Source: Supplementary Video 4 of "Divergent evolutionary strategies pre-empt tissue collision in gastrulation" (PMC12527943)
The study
The authors compare gastrulation across fly species and, in Drosophila melanogaster, use genetics and light to ask what the cephalic furrow (CF), an epithelial fold at the head–trunk boundary, does for the embryo.

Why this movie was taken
It tests a local mechanical perturbation without altering genetic patterning. Both embryos carry Opto-DNRho1, a light-activated dominant-negative Rho1 that inhibits actomyosin contractility where illuminated. Left: sham control (0% laser). Right: photo-activated (0.1% 405-nm laser). The blue rectangle is the illuminated region, centred on the domain where the CF normally starts; pulses of 3 s were repeated every 90 s, starting 16–33 min before gastrulation. Membranes are labelled with 3xmScarlet-CaaX (white). Top: lateral surface projection of the head region. Bottom: z-axis reslice of the same embryo. Coloured arrows are authors' annotations. Two-photon imaging; the clock (h:min, zero is gastrulation onset) runs from -00:03 to 01:18, about 1 min per frame. Scale bars 30 µm.

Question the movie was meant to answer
How do the shape and cell behaviour of the epithelium in and around the illuminated region compare between sham and photo-activated embryos over time?

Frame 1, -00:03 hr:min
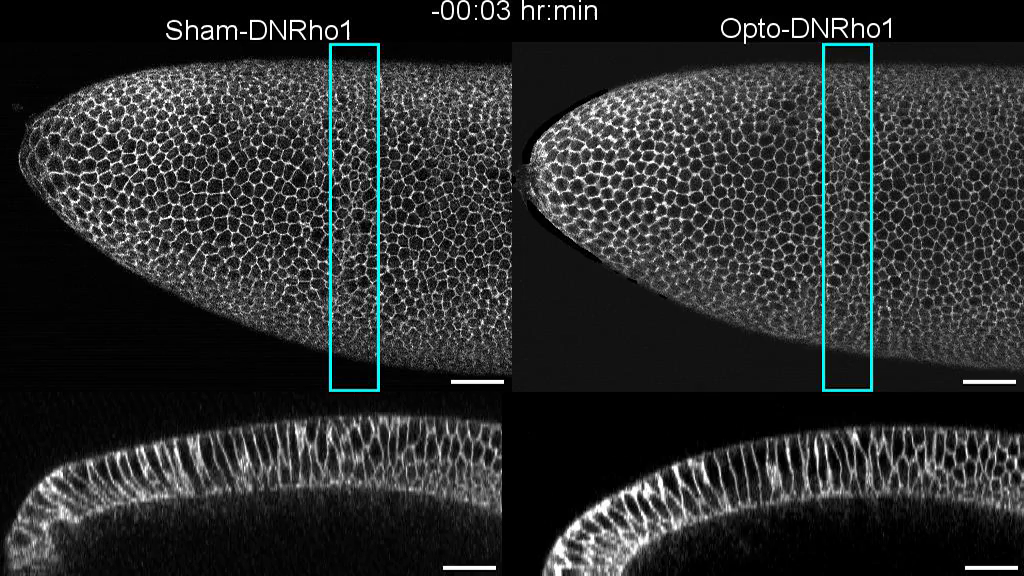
The embryo at this stage is a single sheet of columnar cells wrapped around a yolk core, newly made by cellularization. In normal *Drosophila*, head–tail patterning genes (overlapping Eve and Buttonhead) specify a narrow band of initiator cells at the head–trunk boundary. Rho1 activates myosin there, and contraction along the lateral membranes shortens these cells and draws them inward to start the cephalic furrow. Soon afterwards, head cells divide in mitotic domains and the trunk germband extends, so both tissues could push toward this boundary. The experiment blocks contractility only in the initiator band, leaving cell fate intact, and asks what the epithelium does without a timely fold.

Three minutes before gastrulation, neither embryo has folded. In both, CaaX-labelled membranes outline a continuous mosaic of polygonal apices, and the reslices show one layer of tall cells with a smooth outer surface and an even basal edge against the dark yolk. The photo-activated band has already received its first light pulses, yet its cells remain joined and columnar, so inhibiting Rho1 has not visibly disrupted the sheet. Absence of a furrow is not yet an effect, because the sham has none either. Cells look somewhat smaller apically around the boxed band in both embryos, so I would not attribute that to light.

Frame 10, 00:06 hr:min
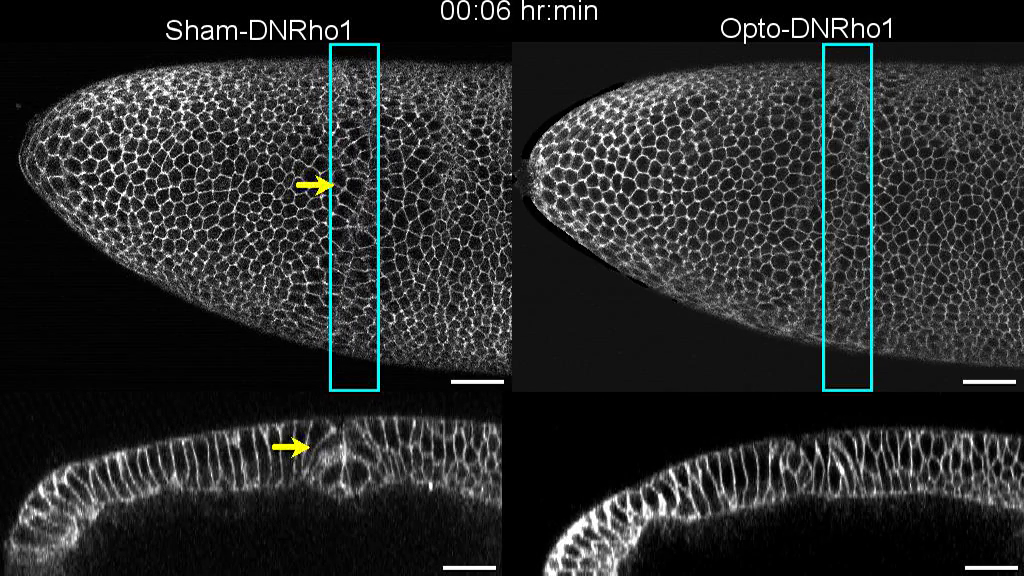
In the sham embryo, the initiator cells have begun the cephalic furrow on schedule. From about 00:00 they shorten and drop below the surface, and by 00:06 rounded, swollen cell bodies sit at the base of the epithelium and bulge slightly into the yolk. Neighbours on both sides stay attached and arch over them, and at the surface their apices stretch head-to-tail toward a narrow seam. That geometry fits cells being pulled inward from within the band: lateral myosin probably shortens the initiators while their near-constant volume widens them basally. The rest of the head sheet stays columnar, so the change is local.

In the photo-activated embryo, the same band remains a full-height layer with no inward step and a smooth basal edge, though some cell outlines there look slightly tilted or irregular. From about 00:05 one cell just ahead of the band, outside the light, rounds up high in the sheet, possibly entering mitosis. Because the two embryos began alike, the difference within the band supports Rho1-dependent contractility driving initiation. A mere delay is still possible, and no buckling has appeared yet.

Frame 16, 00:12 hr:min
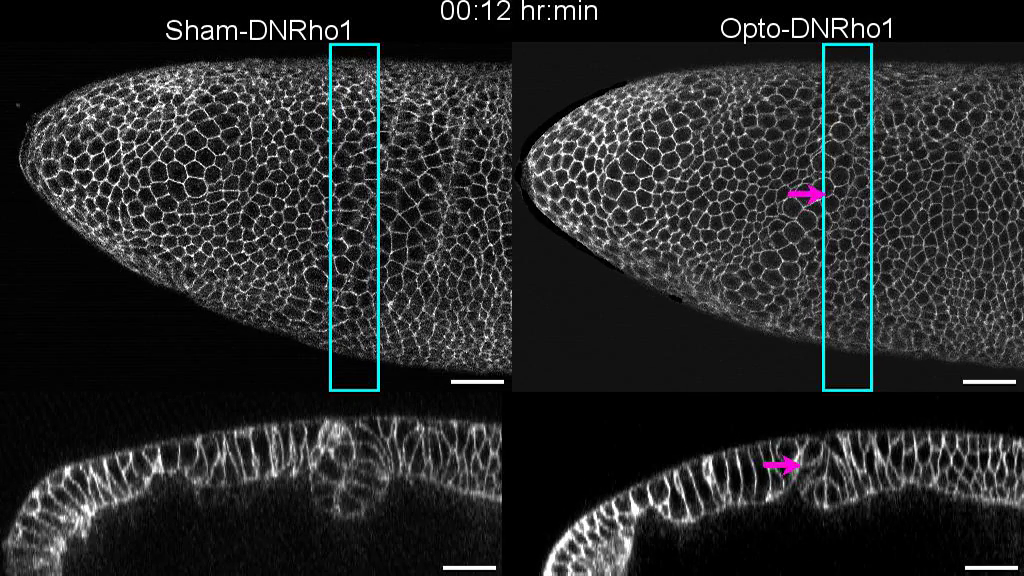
The sham furrow is moving from initiation to invagination. The initiators at its base now bulge roughly twice as far into the yolk, and curved neighbouring cells line both sides, so the neighbours are probably rolling in after the initiators while staying attached.

The photo-activated sheet starts to buckle at the anterior edge of the band. A notch opens in the basal edge at 00:08, close under the cell that rounded up ahead of the band. By 00:10-00:12 cells just behind the notch tilt, fan out and bulge into the yolk, with at most a shallow dimple outside. Cells in the middle of the band stay full height, so initiators are not visibly shortening in place. Apices beside the band swell and round, probably for mitosis, while trunk cells behind it shift about 4 µm headward, so the cells between are probably squeezed inward. In *btd* mutants, swelling mitotic cells compress their non-dividing neighbours, which fold in first (PMC12527948), and in this study's *btd* RNAi embryos a similar bulge appears between about 00:07 and 00:12. Residual contractility remains possible.

Other patches of head cells enlarge and round in both embryos, but I see no completed divisions yet.

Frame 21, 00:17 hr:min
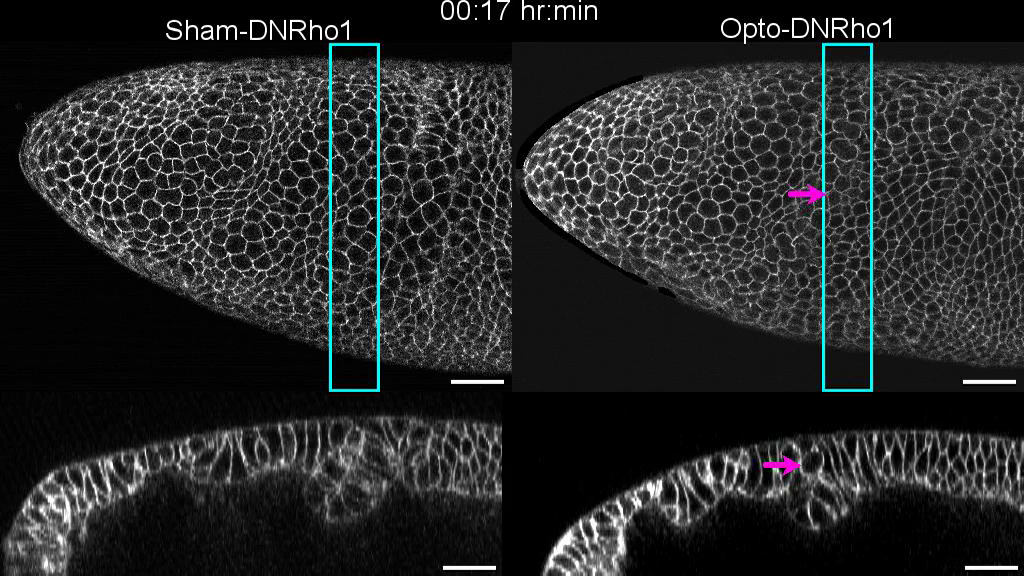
The buckle in the photo-activated sheet is deepening. Cells at the band's anterior edge form a rounded lobe clearly deeper in the yolk than at 00:12; surface to lobe base is now about 54 µm, from about 45 µm before. A large round cell sits near the surface directly above, probably in mitosis with its body drawn toward the apex, and the lobe cells lie wedged beneath it. The outer surface has no open cleft. The trunk sheet just behind the band shifts a further 8 µm headward while head cells just ahead hardly move, so tissue is converging on the lobe. That favours compression over a late start by the initiators, though residual or escaping Rho1 activity could add to it.

In the sham, the lobe scarcely deepens, while larger apices fill the box as head cells ahead of it move about 5 µm toward the furrow.

In both heads, rounded cells near the surface alternate with cells that fan out basally, so basal fanning does not require furrow initiation. In the sham, a patch of enlarged head cells pinches into dumbbells and separates into pairs from about 00:14, so these are divisions.

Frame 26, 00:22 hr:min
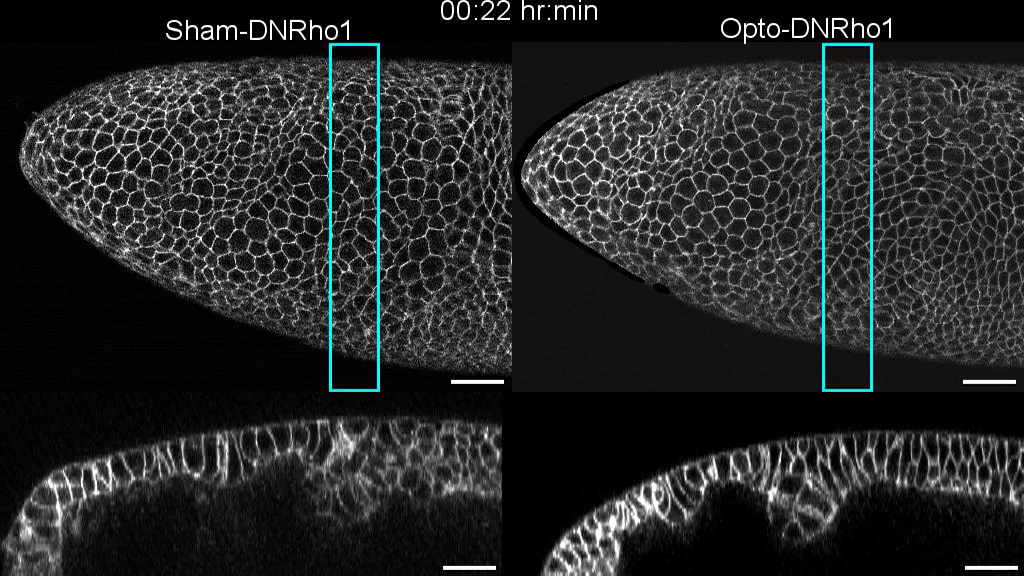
The photo-activated epithelium now holds a closed fold without an open furrow. From about 00:19 cells in the lobe lie crosswise on either side of a central membrane line, like two walls of a sheet pressed together, and by 00:22 these are several short, transverse profiles reaching about 57 µm below the surface. The line is probably where apical surfaces meet, although membranes alone cannot prove polarity. Neighbours tilt and taper over the lobe, so the surface stays continuous. The trunk sheet behind the band moves another 7 µm headward and the head just ahead moves about 3 µm trunkward, so compression from both sides could keep pushing cells in. Weak residual contractility remains possible.

Division now accompanies this squeeze: just behind the band, one large round cell elongates at 00:20, pinches at 00:21 and is two daughters by 00:22.

In the sham, the fold is being displaced or tilted toward the trunk. Larger apices fill the space before the seam as head cells move 4-5 µm trunkward, and the lobe in the reslice merges with a many-layered jumble beneath the trunk sheet, where oblique sectioning blurs its depth.

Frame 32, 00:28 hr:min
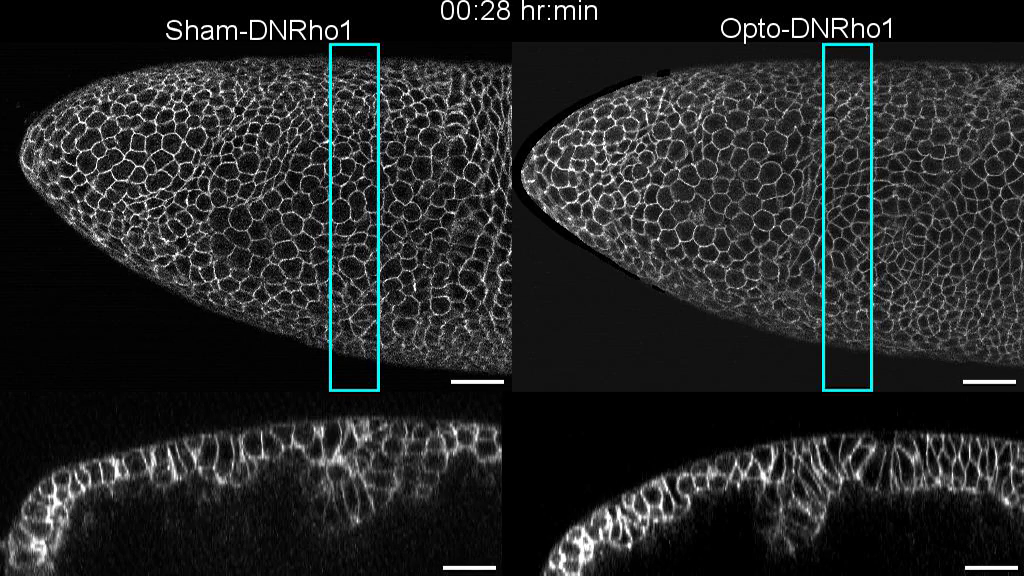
The photo-activated epithelium begins a second infolding just behind the first. From about 00:26 trunk cells behind the band splay at their bases while their outer ends converge and drop slightly below the surface, and by 00:28 a small notch marks the outer surface there. The older fold keeps its central line and narrows, with long, slanted cells crowding above and behind it. The trunk sheet flows about 8 µm headward while head cells just ahead of the band move little, so compression comes mainly from the trunk side here, probably from germband extension. Head cells ahead of the fold are short and almost cuboidal with broad apices, and those in and just ahead of the band are narrow. One round head cell beside the band elongates at 00:27 and is two daughters by 00:28.

In the sham, the invaginated cells are resolved again as a fan of elongated cells beneath a thin surface layer, so the fold persists, and the trunkward movement of head cells has stopped.

The photo-activated head sheet thins further, and its basal bulge farther forward flattens; the sham head, thinnest near 00:17, does not.

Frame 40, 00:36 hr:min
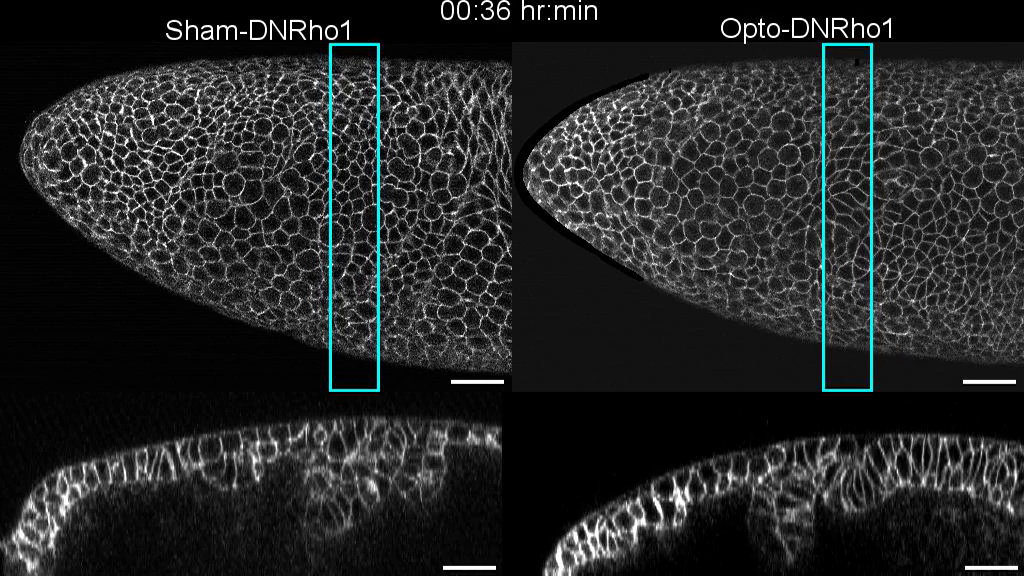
The second infolding of the photo-activated sheet deepens into a compact fold. From about 00:31 its cells form a nearly symmetric fan: outer ends meet below the surface under a narrow notch, neighbours arch over from both sides, and basal ends bulge into the yolk. The notch is clearest from about 00:30 to 00:34. Its site moves from just behind the band into the illuminated region. About 10 µm of trunk movement toward the head in this interval, roughly 35 µm since 00:06, against a few micrometres in the head cells just ahead, makes compression the most likely cause, and folds of this kind are known in embryos lacking a CF (PMC12527948). Residual contractility or mitotic crowding could add to it. The older fold stays deep beneath short head cells, its cells crosswise on both sides of a central line, so that internalization is not reversing.

In the sham, the invaginated cells persist as a broad mass under a smooth surface. Apices become smaller and more numerous near both head tips and in the sham's box, and dumbbell-shaped cells split just behind that box, so divisions are completing there.

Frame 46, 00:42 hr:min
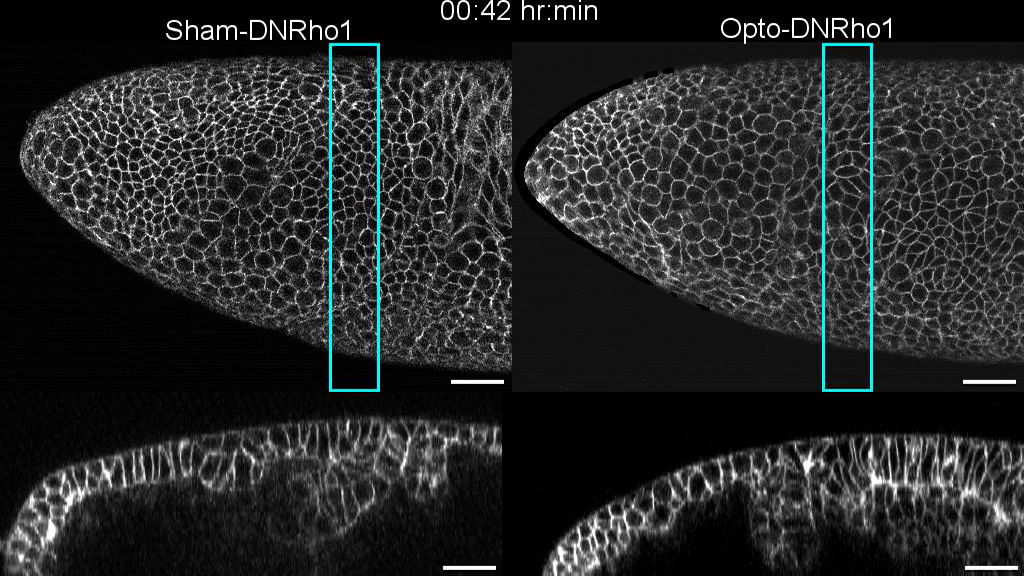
The second fold of the photo-activated epithelium closes over instead of deepening. Its outer notch disappears by about 00:38 and its fan narrows and loses its round outline, but its base stays about as deep in the yolk while separate cells form a new layer above it. Internalized cells therefore probably remain, although they become hard to follow. The headward flow of the trunk sheet stops in this interval, which fits the pushing having ended, and the trunk cells beside the fold return to tall, parallel columns. Several apices in the band enlarge and round, probably for mitosis.

The older fold persists. Its trunk-side wall ends in a long, straight border facing the yolk, so this border is probably basal. From about 00:40 a dense wedge of membrane sits at the top of that border, where short head cells meet the tall trunk sheet.

Deeper tissue appears beneath the trunk, below a sharp basal boundary. Mesoderm spreading under the ectoderm is a likely source, but membranes cannot identify it.

In the sham, the internalized mass persists. Smaller apices fill more of the head and box, consistent with divisions, head cells ahead of the box move about 4 µm back headward, and trunk-side apices become strongly drawn out.

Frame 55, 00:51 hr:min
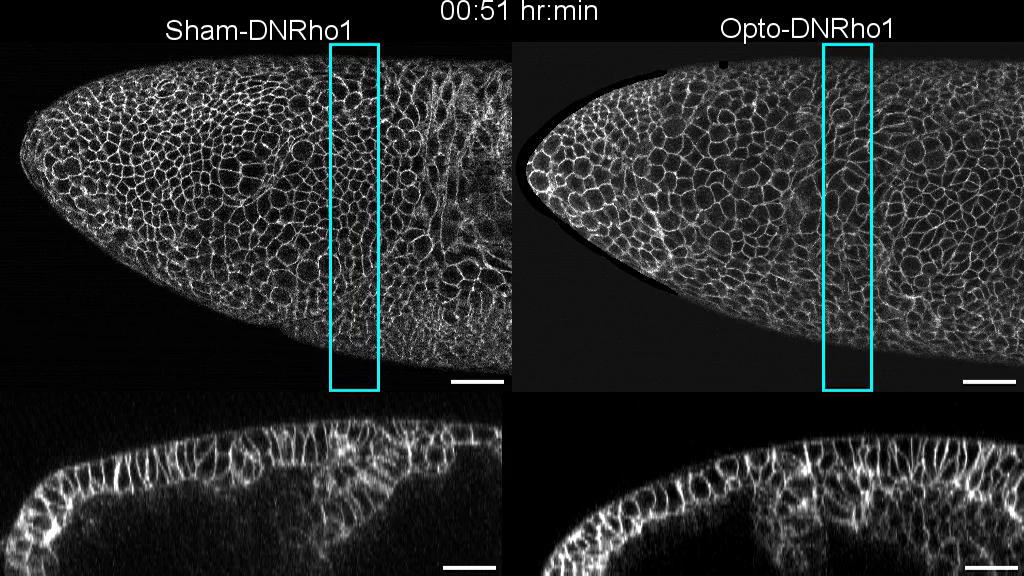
The photo-activated epithelium is becoming disordered across a wider zone, but it still forms no open cleft. From about 00:45, trunk cells behind the band tilt, widen and shorten, so their parallel columns become irregular, and the trunk surface slides back 4-5 µm toward the tail. Large round apices just behind the band suggest mitotic rounding, which could account for the lost columns. Beneath the surface cells of the band, against the old fold's trunk-side border, long cells form a slanted fan with a rounded base in the yolk. These are probably the cells of the second fold, now covered; the smaller profiles farther back may be mesoderm or dividing cells, which membranes cannot distinguish. Apices at the band's trunk edge again become slanted and elongated, so strain persists there, without a new deep bulge.

In the sham, the fold stays internalized and now reads as a compact wedge of elongated cells reaching the yolk from directly beneath the surface. Farther back, the drawn-out trunk-side cells give way to broad, faint apices over a very thin sheet, probably flattening amnioserosa. Small apices fill the boxed region, and head cells ahead of it move about 8 µm headward.

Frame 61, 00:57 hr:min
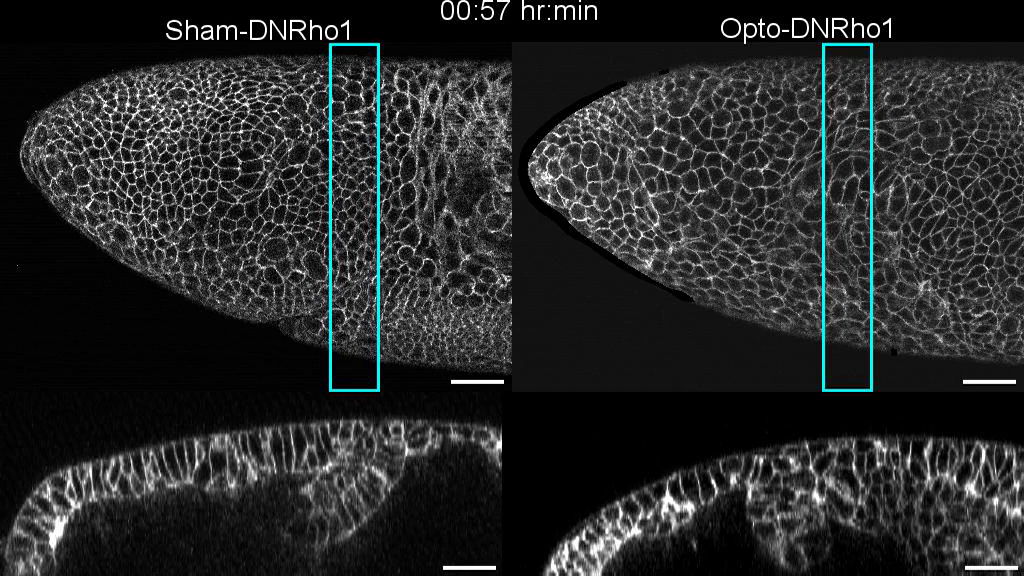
The photo-activated epithelium keeps its internalized cells deep under a continuous surface sheet, still without an open cleft. The old fold is a rounder cluster with yolk ahead of it, and a central line still separates crosswise cells within it. Behind its trunk-side border, a slanted stack of long cells, probably the second fold, also reaches the yolk. Cells bridging them to the trunk have become short and irregular, while those farther back stay more columnar. Apices in and beside the band draw out into slanted, curving strips around broader neighbours, so strain is probably being absorbed by cell stretching and rearrangement as neighbours divide. I see no new inward step. Trunk apices look smaller and more varied than at 00:51, suggesting recent divisions.

In the sham, the fold holds together as an ordered epithelium: elongated cells lie side by side in a smooth-edged fan, separated by a clear notch from the head's basal surface. The head cells that were rounded and bulging at 00:51 are again slender columns, consistent with recovery after mitosis, and those ahead of the box move another 5 µm headward. The contrast is thus in organization as well as timing: the sham has one coherent fold with an orderly sheet beside it.

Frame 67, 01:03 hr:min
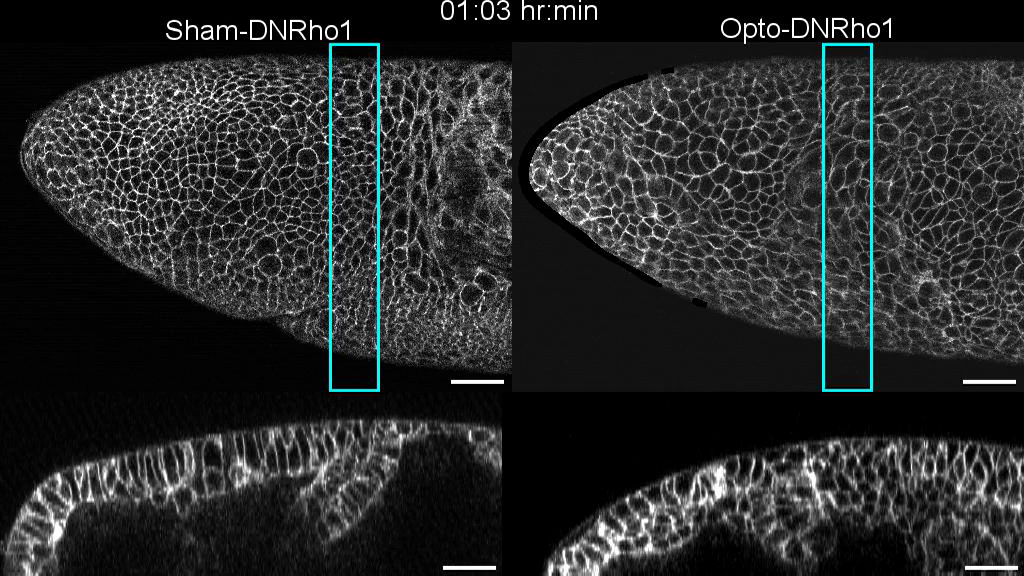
The photo-activated epithelium is losing the distinct outline of its old fold as neighbouring tissue packs around it. The yolk notch ahead of it shrinks and fills with cells between about 00:59 and 01:03, and the head layer in front changes from a short single row to crowded, partly stacked profiles with a dense membrane knot. Head spreading, oriented divisions or oblique sectioning could all produce this. From about 01:00 several cells lie crosswise against a long, slanted membrane line reaching toward the surface. This line keeps the place of the old fold's trunk-side border, with long cells of the second infolding behind it, so it is probably a boundary between two internalized masses. Surface apices in the band remain slanted but develop no new groove. Near the head tip, large round apices give way to smaller ones, consistent with completed divisions.

The sham fold keeps its depth but slims into an orderly strip of columnar cells, with a clear yolk-filled gap toward the trunk. Head cells just ahead of the box have moved about 24 µm headward since 00:28, while the head sheet thickened, so tissue may be starting to feed back out of the fold.

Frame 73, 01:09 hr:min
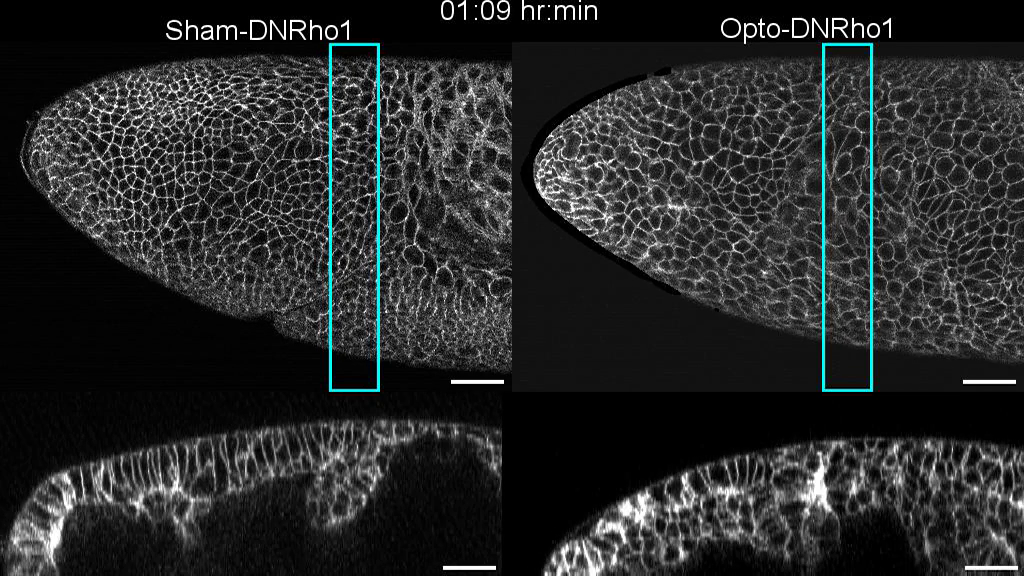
The photo-activated embryo's internalized tissue becomes divided by a dense, upright seam. The slanted membrane line at the old fold's trunk-side edge gradually thickens, and cells on its head side lie crosswise with their ends against it. Because it keeps the position of the border that faced yolk at about 00:40, it is more likely where the two infolded masses press together than an apical cleft, though membranes alone cannot prove polarity. The seam stops below a smooth surface layer. Ahead of it, head cells regain slender columns above deeper profiles, and the knot seen there at 01:03 disperses, so it was transient crowding. Slanted apices in the band become somewhat more polygonal, suggesting strain is easing.

In the sham, the internalized strip becomes shorter and rounder, with small polygonal profiles replacing many long columns. Head cells ahead of the box continue about 6 µm headward, which fits early retraction; cell division or a shifted section could also contribute. A cluster also protrudes more clearly beneath the mid-head sheet, possibly ingressing or migrating cells.

